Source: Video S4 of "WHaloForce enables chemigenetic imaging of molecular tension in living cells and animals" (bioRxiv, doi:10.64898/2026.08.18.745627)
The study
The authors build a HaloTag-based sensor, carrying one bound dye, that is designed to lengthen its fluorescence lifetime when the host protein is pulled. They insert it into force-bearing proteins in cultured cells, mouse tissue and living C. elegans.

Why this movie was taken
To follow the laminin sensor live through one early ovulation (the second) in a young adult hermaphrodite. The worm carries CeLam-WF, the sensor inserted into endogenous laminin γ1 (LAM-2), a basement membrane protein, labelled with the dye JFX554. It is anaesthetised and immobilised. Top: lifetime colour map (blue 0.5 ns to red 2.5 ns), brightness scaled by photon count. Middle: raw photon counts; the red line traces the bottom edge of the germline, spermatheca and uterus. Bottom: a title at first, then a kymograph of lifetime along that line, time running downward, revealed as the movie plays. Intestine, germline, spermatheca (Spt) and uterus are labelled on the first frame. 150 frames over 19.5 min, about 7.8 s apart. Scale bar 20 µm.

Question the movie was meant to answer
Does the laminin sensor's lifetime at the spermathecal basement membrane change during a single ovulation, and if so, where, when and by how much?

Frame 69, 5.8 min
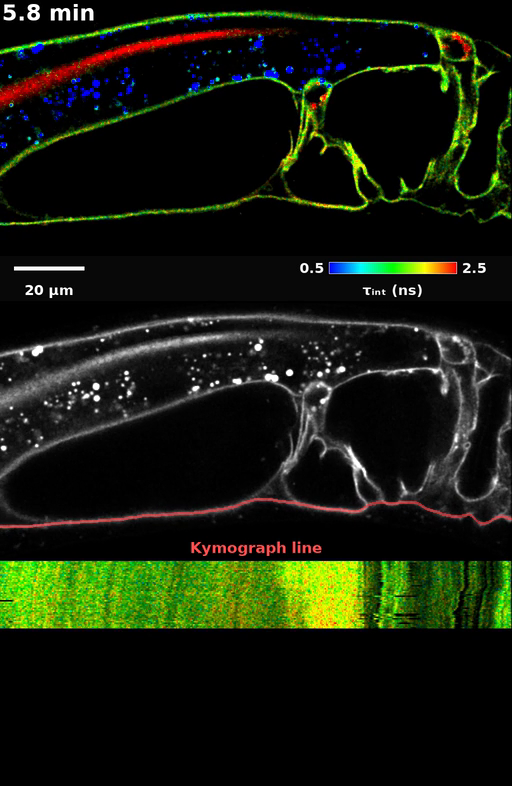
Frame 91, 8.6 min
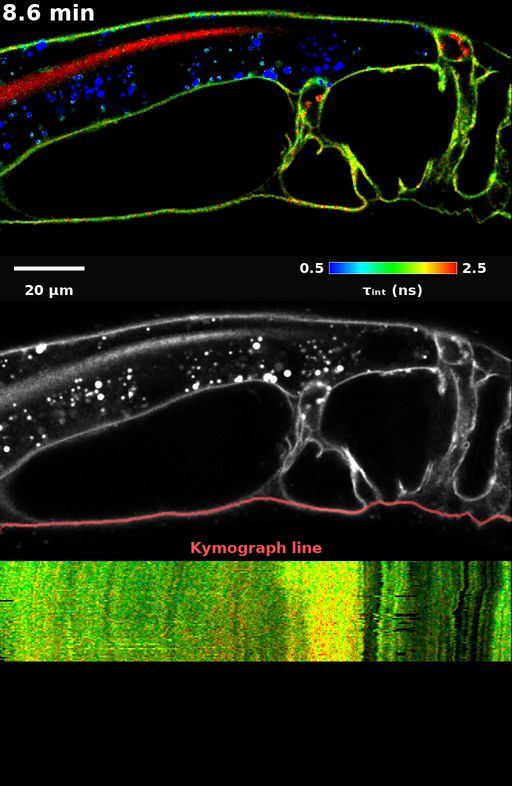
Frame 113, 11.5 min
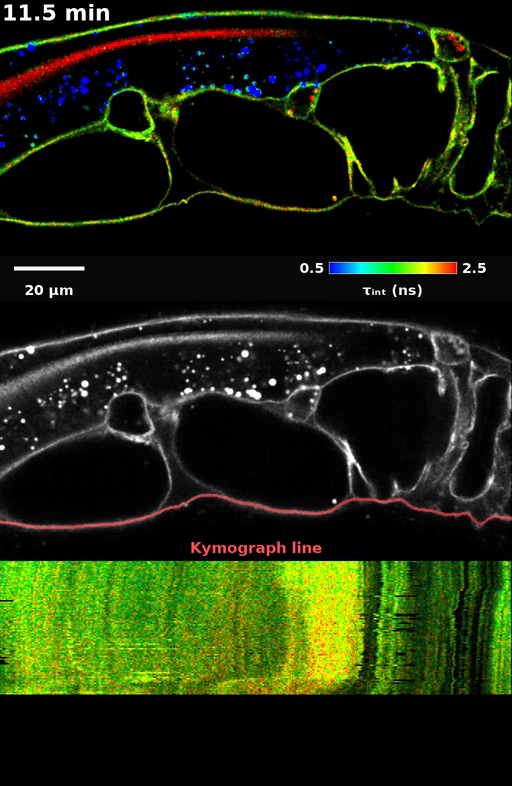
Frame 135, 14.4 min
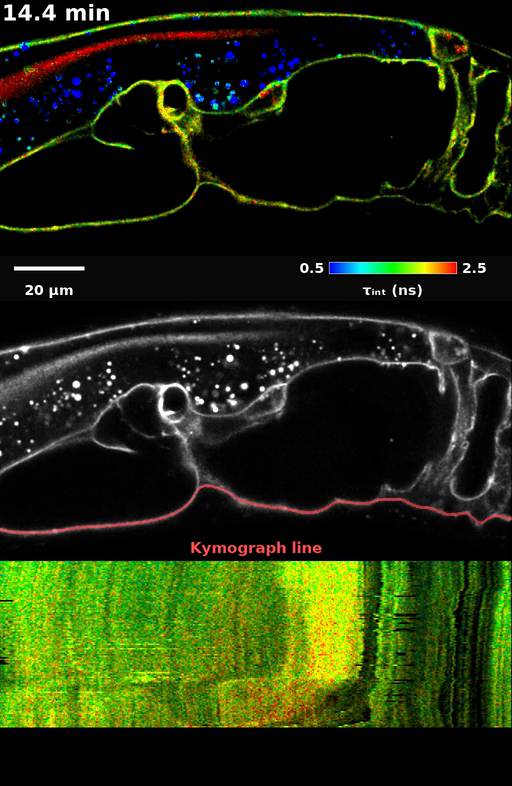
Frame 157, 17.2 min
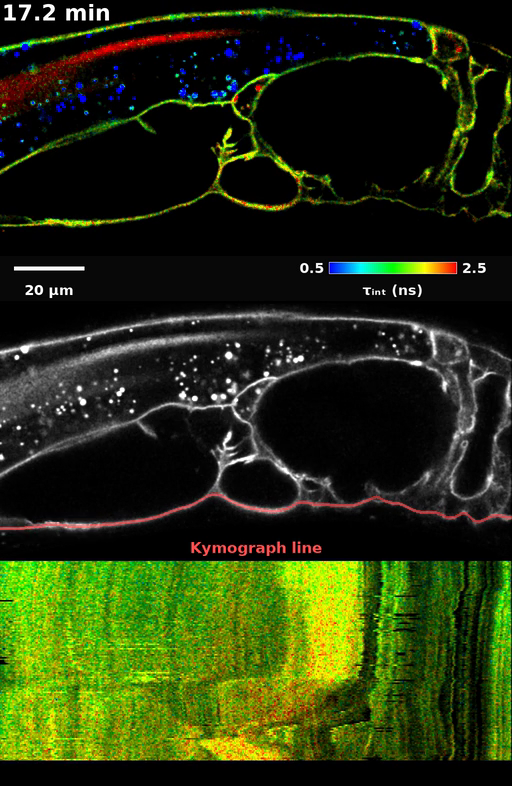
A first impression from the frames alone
One stretched sheet splits into opposite lifetime responses at its two ends. Seen (values read from display colours): while the bag is occupied, the uterine half gains about 0.03-0.05 ns over the germline and the ovarian half loses a similar amount. The split is clearest at about 12.5-14 min and fades after exit. A whole-sheet average would hide it. Inference: load may concentrate at the still-shut exit while the newly entered neck side is slack or unfolding. Alternatively, matrix slides along the traced edge and brings different material into each half. Low photon counts in the thinned sheet also broaden the pixel spread.

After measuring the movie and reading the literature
Two-end lifetime split depends on where edges are drawn
In one filmed ovulation, the sheet around the worm's sperm-storing pouch seems to show a rising tension-sensor signal at one end and a falling one at the other, but the fall is missing in a second reading of the same movie and the rise reverses when the pouch's edge is drawn at its true exit.

What is missing comes first. This is one ovulation in one animal, without raw photons, matrix marks or a control ovulation, so cause cannot be tested.

As an oocyte enters, the basement membrane around the spermatheca stretches. The first reader saw the uterine half gain lifetime and the ovarian half lose it, and proposed that load gathers at the shut exit. I decoded lifetime from display colour twice: from the authors' kymograph and from the image panel along their line.

The full opposite split appears in 1 of 8 weighted tests, four boundary definitions in two sources: the kymograph, cut at the bright edge (+0.050±0.012 and -0.040±0.014 ns). With automatic edges it recurs at 4 of 6 thresholds in the kymograph but 0 of 6 in the panel, where the ovarian half never falls. The uterine gain of the bright sheet is sturdier, passing 4 of 6 and 3 of 6 thresholds. It reverses when the bag is taken to its anatomical exit (-0.040±0.011; -0.023±0.014 in the panel, within 2 SE) and vanishes with halves of equal brightness (-0.005, +0.001). Unweighted, those equal-brightness uterine halves fall.

The plain event is mechanical. The traced bag lengthens about 1.9-fold at roughly constant summed brightness, and its bright part retreats about 75 pixels from the exit, leaving dim, short-lifetime sheet. I infer that valve or uterine sheet is drawn in, or that the flank has thinned; the movie cannot say which. At the ovarian end the trace runs where bag and gonad membranes merge.

Is moving sheet enough? I froze lifetime per brightness element at pre-entry values and moved only the sheet. In the panel this gives the bright-edge contrast early (+0.056 against +0.047) and most of it late (+0.072 against +0.093). In the kymograph it gives half early and a third late (+0.046 against +0.137), and it misses the late fall at the anatomical edge in both. So redistribution is the leading cause, not the whole. Late in occupancy the middle rose 0.02-0.07 ns and the exit bin fell 0.13-0.16. Low photon counts account for at most about 0.03 ns of that. Pre-entry drift in contrast is also about 0.03 ns.

Load at the exit is not supported: sheet touching the exit reads lowest, and the peak lies short of it. The paper's single plc-1 RNAi image points the same way by eye.

The paper reports only a 'modest increase' and plots no halves. A small mid-bag rise fits that and remains open. Settling it needs raw photons, marked matrix, many ovulations and the force-insensitive control.

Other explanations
Percentages overlap, since causes can add.

(a) Load concentrates at the still-shut exit, neck slack: about 7%. For: bright-sheet uterine half gains in both sources. Against: the sheet touching the exit has the lowest bag lifetime (last bin +0.142 to -0.013 ns kymograph, +0.168 to +0.040 panel); the late peak at x 280-310 is 60-90 px short of the exit; ovarian loss absent in 6 of 6 panel thresholds; the flap parts between frames 124 and 127, about 13.0-13.4 min, inside the 'clearest' window.

(b) A real mid-bag rise in late occupancy on top of redistribution: about 40%. For: bins 5-6 rise in both sources, and the frozen-profile model falls short late. Against: whole bright bag changes only +0.008 (kymograph) or +0.024 (panel) ns, block SE 0.005-0.011; one event; saturation distorts the pre-entry brightness coordinate.

(c) Low-photon bias: about 5%. The authors say low-photon pixel fits are biased downward. I tested lifetime against brightness within fixed columns of the uterus and germline: kymograph brightness 20-35 reads 0.03 ns low, and other bins lie within about 0.03 ns with no steady downward trend. That is too small for the exit bin's fall.

(d) Drift or noise in one animal: about 15%; the contrast drifts about 0.03 ns before entry.

(e) Display and sampling error: about 25% for the ovarian loss alone; the two displays disagree in sign there.

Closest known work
Nearest: the source preprint 10.64898/2026.08.18.745627 (opened): same event, whole-bag 'modest increase'. Left over: regional halves are not reported.
PMC11518831 (passages opened), nearest independent paper: laser cuts of spermathecal actin and apical junctions; tension in the occupied bag attributed largely to the embryo. Same organ and state; differs in structure, with central cells only and no matrix lifetime or entry-exit comparison in the passages read.
PMC3650001 (passages opened): entry stretches the bag; calcium waves run from the distal end toward the exit. Same axis; calcium, not matrix.
PMC7340503, PMC7444582, PMC8531952 (search listing only, not opened): oocyte transit and contractility.
Eight searches found no paper on regional laminin tension during ovulation; that covers openly licensed titles and abstracts only.

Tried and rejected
Lifetime-colour saturation: under 0.5% of pixels near 2.5 ns. Low-photon bias as main cause: at most about 0.03 ns in the dimmest kymograph bin. Hand-drawn edges as cause of the uterine gain: rejected, since automatic edges recover it in 4 of 6 kymograph and 3 of 6 panel thresholds. Pure redistribution: insufficient for late occupancy in the kymograph. Equal-brightness halves: no opposite split, but the kymograph ovarian half does fall (-0.029±0.013) and unweighted uterine halves fall. Post-exit profile as the frozen template: predicts bright-edge +0.055/+0.074 (kymograph) and +0.067/+0.084 (panel), closer to the bright-edge values observed but wrong on the late anatomical edge.

